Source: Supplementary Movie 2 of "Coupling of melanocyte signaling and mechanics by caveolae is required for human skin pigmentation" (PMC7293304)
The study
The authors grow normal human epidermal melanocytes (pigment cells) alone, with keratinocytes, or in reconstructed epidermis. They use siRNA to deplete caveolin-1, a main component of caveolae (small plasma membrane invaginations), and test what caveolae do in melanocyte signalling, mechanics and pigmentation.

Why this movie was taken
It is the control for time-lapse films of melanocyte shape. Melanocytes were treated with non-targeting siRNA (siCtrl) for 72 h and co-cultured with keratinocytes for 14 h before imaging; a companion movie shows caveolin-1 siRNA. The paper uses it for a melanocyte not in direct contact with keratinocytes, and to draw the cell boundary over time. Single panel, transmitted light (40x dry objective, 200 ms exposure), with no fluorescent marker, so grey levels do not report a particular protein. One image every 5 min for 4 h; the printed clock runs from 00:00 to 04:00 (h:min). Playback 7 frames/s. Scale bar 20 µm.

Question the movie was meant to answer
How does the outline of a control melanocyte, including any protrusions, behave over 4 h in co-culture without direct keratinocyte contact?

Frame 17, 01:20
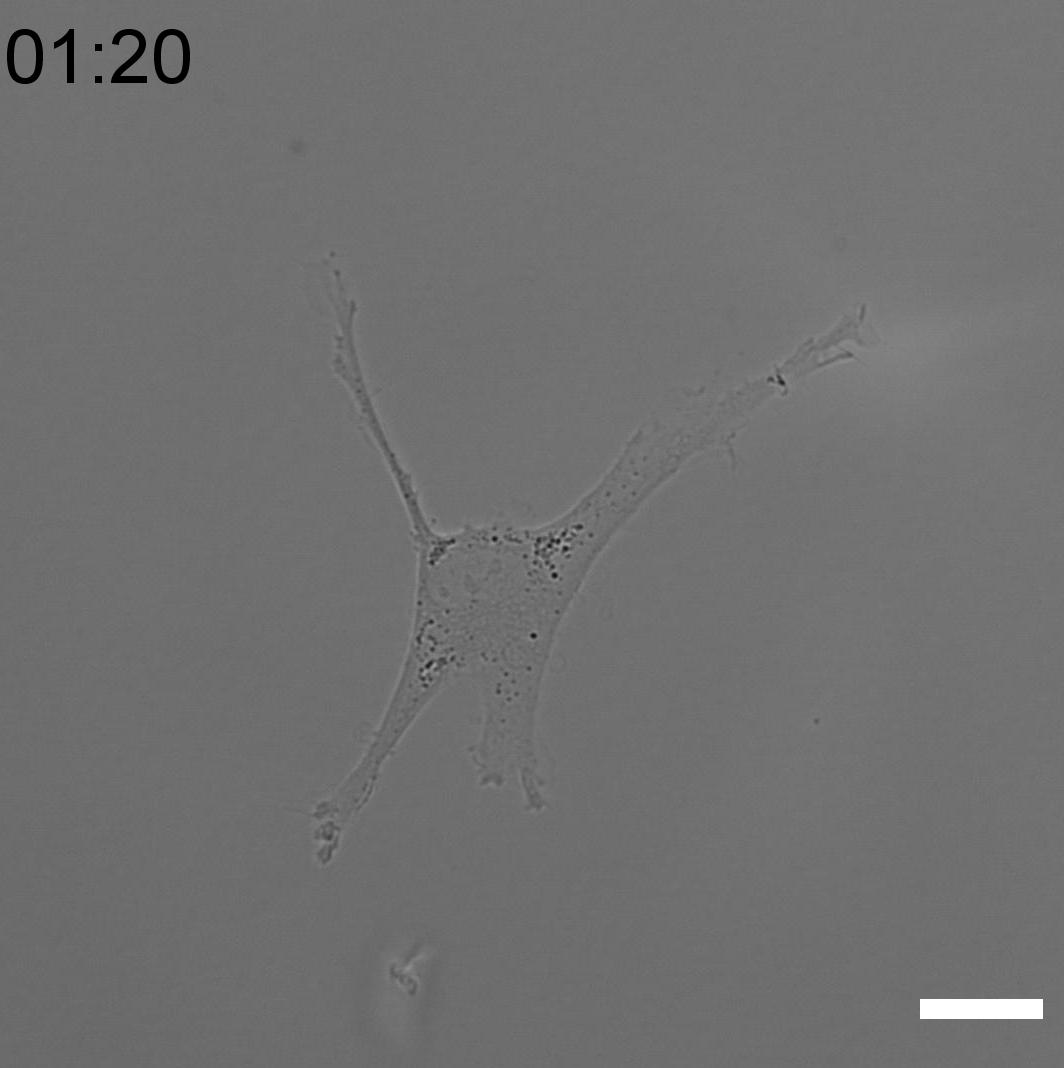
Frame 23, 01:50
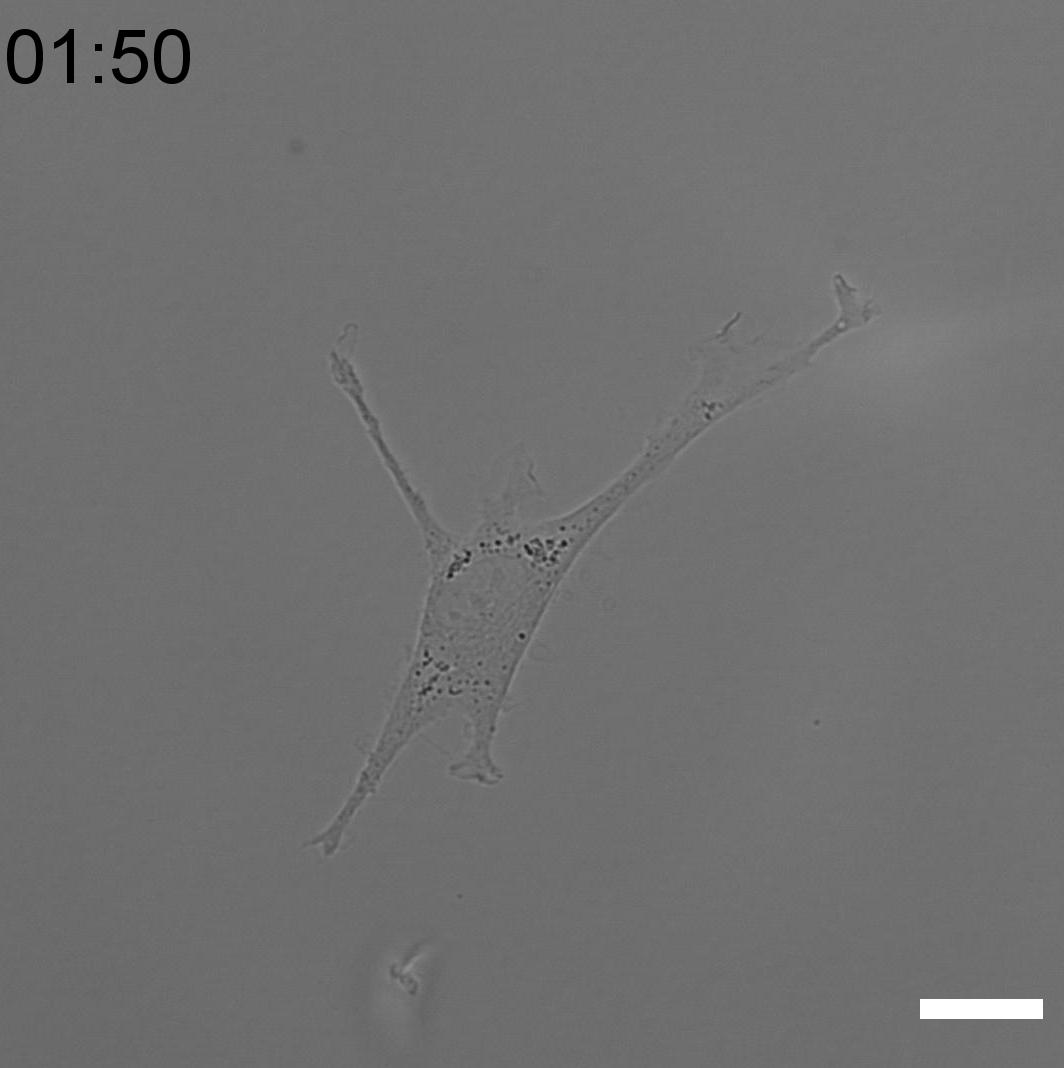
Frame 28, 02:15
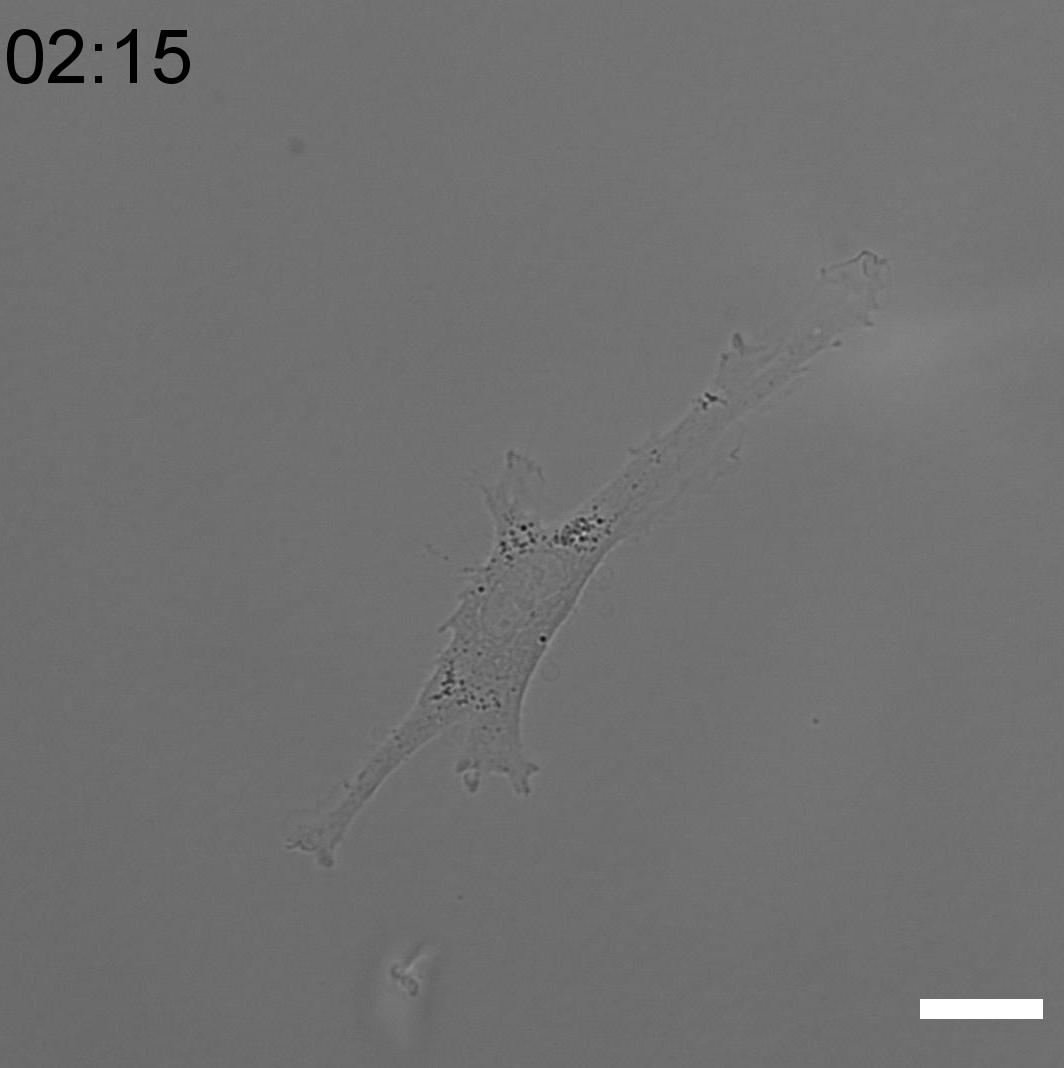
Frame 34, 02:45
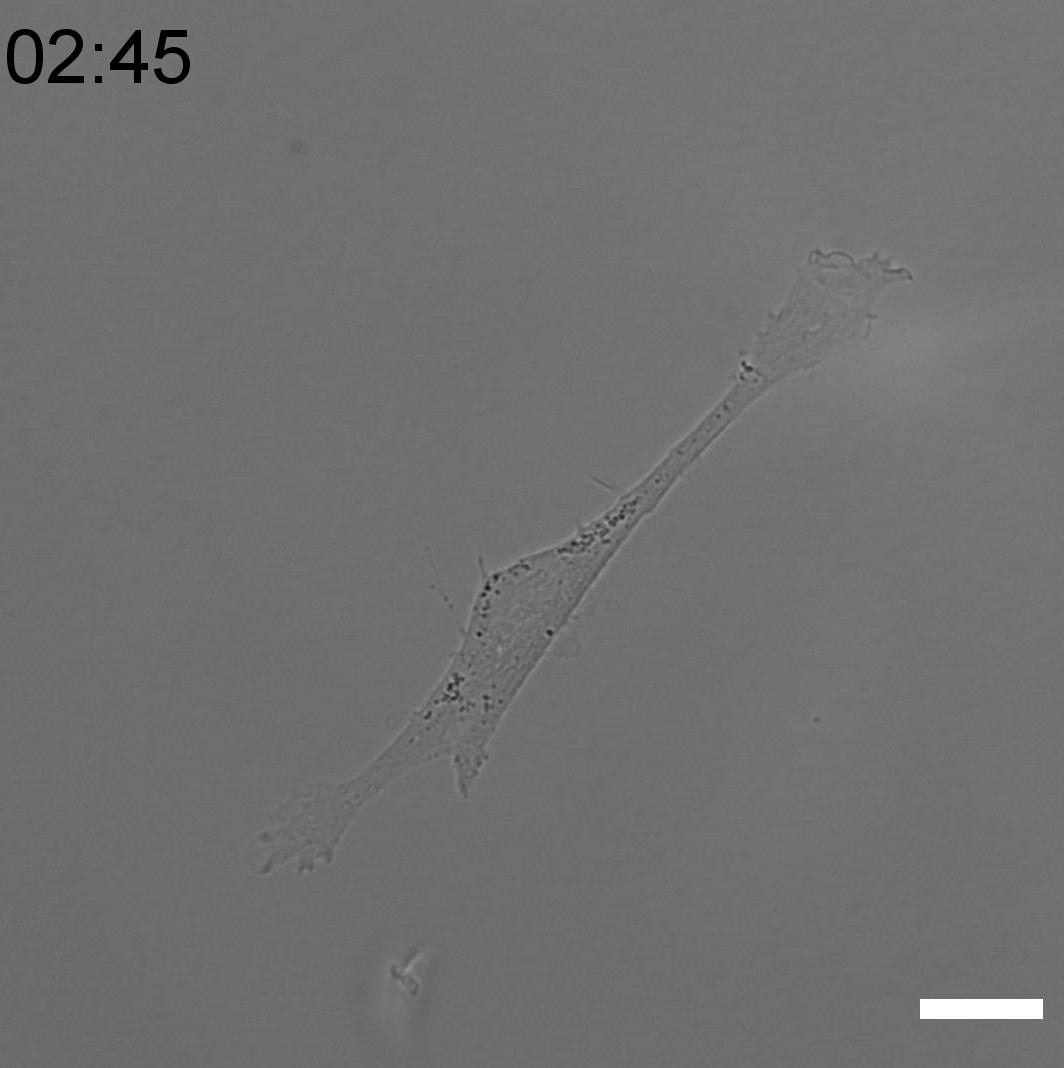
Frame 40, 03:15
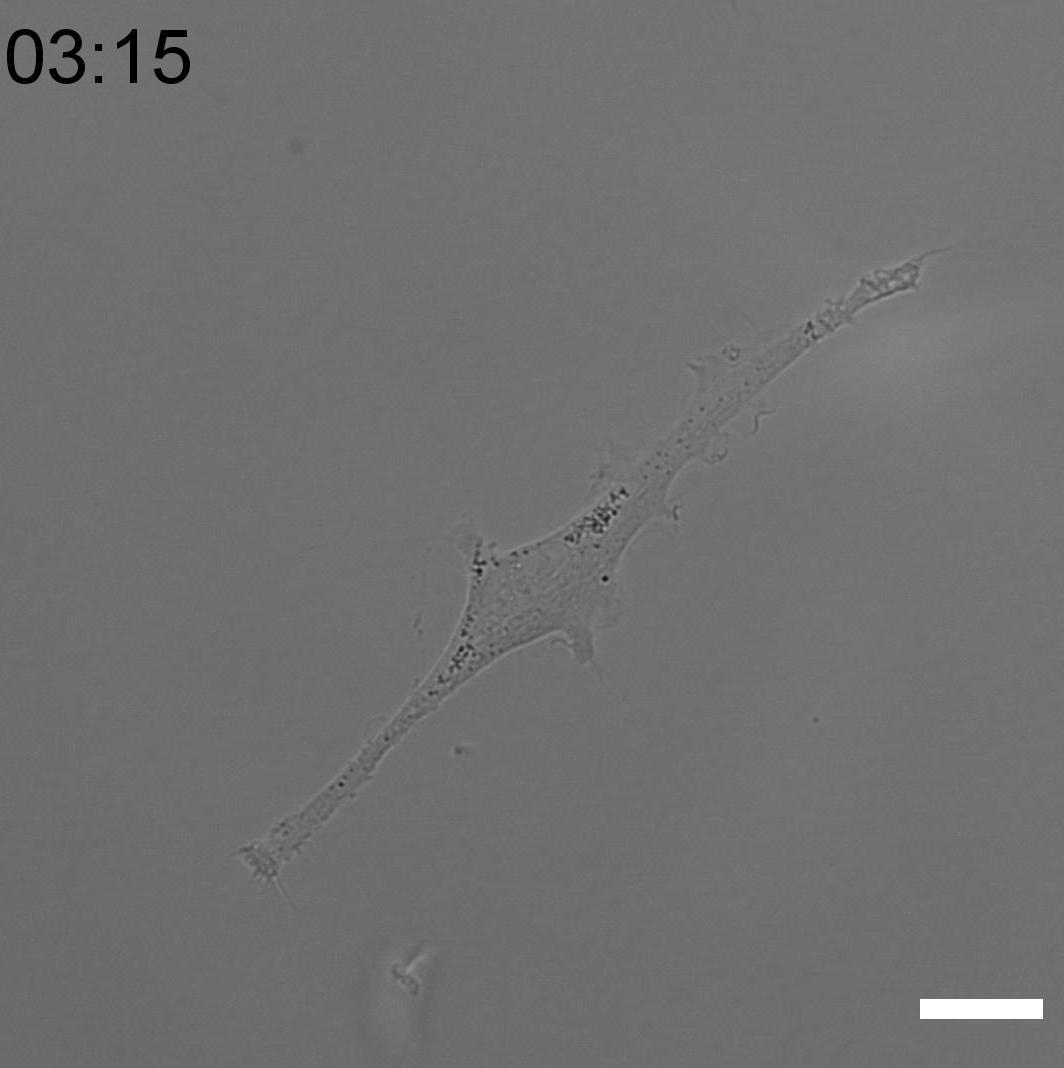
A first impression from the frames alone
The wide zone of the long arm passes outward to the tip, like a growth-cone-like wave. Seen: at 02:10-02:20 the arm is broad from the body outward. By 02:30-02:35 the inner part is slim and only the part beyond the granule cluster is wide. By 02:45-02:50 the width is confined to the terminal fan, and the tip ends several micrometres farther out by 02:55. A less continuous version may precede it: broad inner arm at 01:15-01:25, side lamella near the granules at 01:45, reopened fan by 02:10. Established: neurons send growth-cone-like actin waves along neurites, and their arrival can accompany tip extension. Inference: a melanocyte dendrite may use a similar travelling actin programme. Against a simple wave, some distal spreading at 02:00 precedes the inner widening, so the outward sweep is clearest for the trailing edge of the wide zone.

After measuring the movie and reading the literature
Widening shifts outward along a pigment cell's arm
In 2 of the 3 arms measured (one per cell, in two cultured human pigment cells), widened zones tended to shift from near the cell body outward, but only about 3 of 6 widening episodes clearly did so, and no actin was imaged, so likeness to the growth-cone-like waves of neurons is untested.

Melanocytes come from the neural crest and build long dendrites. The first reader proposed that a broad zone on one dendrite moved outward to its tip, like the growth-cone-like waves of neurites.

The deciding tests, actin labelling, faster filming and Rac or Arp2/3 inhibition, cannot be done on these films. What follows concerns shape only.

The reported sweep is present. After drift correction, arm width across a fixed axis peaks in the inner arm at 02:15, the middle at 02:30 and the outer part at 02:45. The rear of the broad zone advances at about 0.7 µm/min. Over the whole movie, width changes are followed by later changes farther out more than the reverse, beyond a null without preferred direction. This holds in frames 1-24 too, where widening near the body (01:05-01:15) gives way to mid-arm (01:20) and then a zone beside the granules (01:25-01:50).

Several measurements go against a simple wave. A distal lamella exists before the inner arm widens in the flagged window. Leaving out the fan, neither that window nor the whole movie is significantly outward. An early bump stays put or drifts inward; the last widening spreads both ways and withdraws. The control cell's second arm shows no significant bias. Most tip extension comes before the fan fills.

In the caveolin-1-depleted cell, a two-sided flare shifts from about 19 to 43 µm, with significant bias, but with a 13 µm jump between two frames; a later widening stays near the base. The two movies with keratinocytes gave no case: one by eye only, one out of focus. In all, 2 of 3 measured arms and 3 of 6 episodes favour outward movement.

In the first episode granules drift inward as the wide zone moves outward, so it is not just sliding of the arm's contents. In the flagged one, granules and the zone's rear move together, which a fan narrowing from behind explains equally well.

The paper reports only extension and retraction of protrusions, and its outline overlay, Fig. 3d, does not show order along the arm. Neuronal waves look similar but run at 2-3 µm/min; ruffles on fibre-grown non-neuronal cells run at 6.6. What is left as new is the cell type.

Outward-biased widening is therefore seen in one arm of each of two cells. That it is a continuous travelling wave, or made by actin, is untested.

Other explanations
1. Fan consolidation / neck advance (about 0.30; the equal or better account of f31-36 itself): rear (0.73 µm/min) and granule cluster (0.80) move together, 3-7 µm apart; f24-36 not significant without the fan. Against: in f13-23 granules move the other way, and the siCav1 flare is mid-shaft.
2. Independent lamellae appearing in outward order (about 0.22). For: distal lamella at f19-25, both-way growth at f36-43, jump in the siCav1 track, null second arm, 3 of 6 episodes not outward. Against: asymmetry exceeds the null in one arm of each of two cells.
3. Tension or membrane redistribution as the body elongates and the upper-left arm detaches at f24 (about 0.06). For: inner widening follows at f26. Against: the earlier episode precedes it.
4. Drift, focus or segmentation (about 0.02): registration, three thresholds and visible outlines argue against it in the main movie.

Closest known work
NEAREST, PMC5741660 (opened): hippocampal neurons; growth-cone-like waves flare the membrane, run mainly base to tip at 2-3 µm/min, 2-3 per hour; growth cone retracts, enlarges and merges; no net boost to elongation. Same: outward flaring, fan narrowing meanwhile. Differs: cell type, actin and membrane labels, faster, clearly repeated.
PMC4805541 (opened): neuronal waves widen shafts and raise microtubule transport. Same: widening. Differs: labelled neurons.
PMC5372798 (opened): propagative waves scored by phase contrast; cites fin-like waves in 3T3 cells on nanofibres (Guetta-Terrier 2015, not opened).
PMC7374753 (opened): ruffles resembling cyclic actin waves advance at 6.58 µm/min on elongated non-neuronal cells on fibres. Differs: suspended fibres, much faster.
Abstract only: PMC6168249 (bidirectional actin blobs in dendrites, about 1 µm/min); PMC3914813 (protrusions travelling along cell perimeter).
LEFT AS NEW: only the cell type, outward-biased widening in one arm of each of two melanocytes, label-free. Nine searches found no melanocyte report; that is not proof of absence.

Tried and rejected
First two segmentations over-dilated the outline or lost the faint fan; replaced by the fixed-axis measure keeping nearby fan fragments. First surrogate run returned no output; rewritten. Rejected: all widenings move outward (3 of 6 do); wave arrival drives tip extension (wrong order in both cells); whole-arm sliding as the only cause. Dropped from my first draft: 'persists without caveolin-1', since it rests on one siCav1 cell; and 'under 1 µm per minute', since the siCav1 flare is near 1 µm/min.

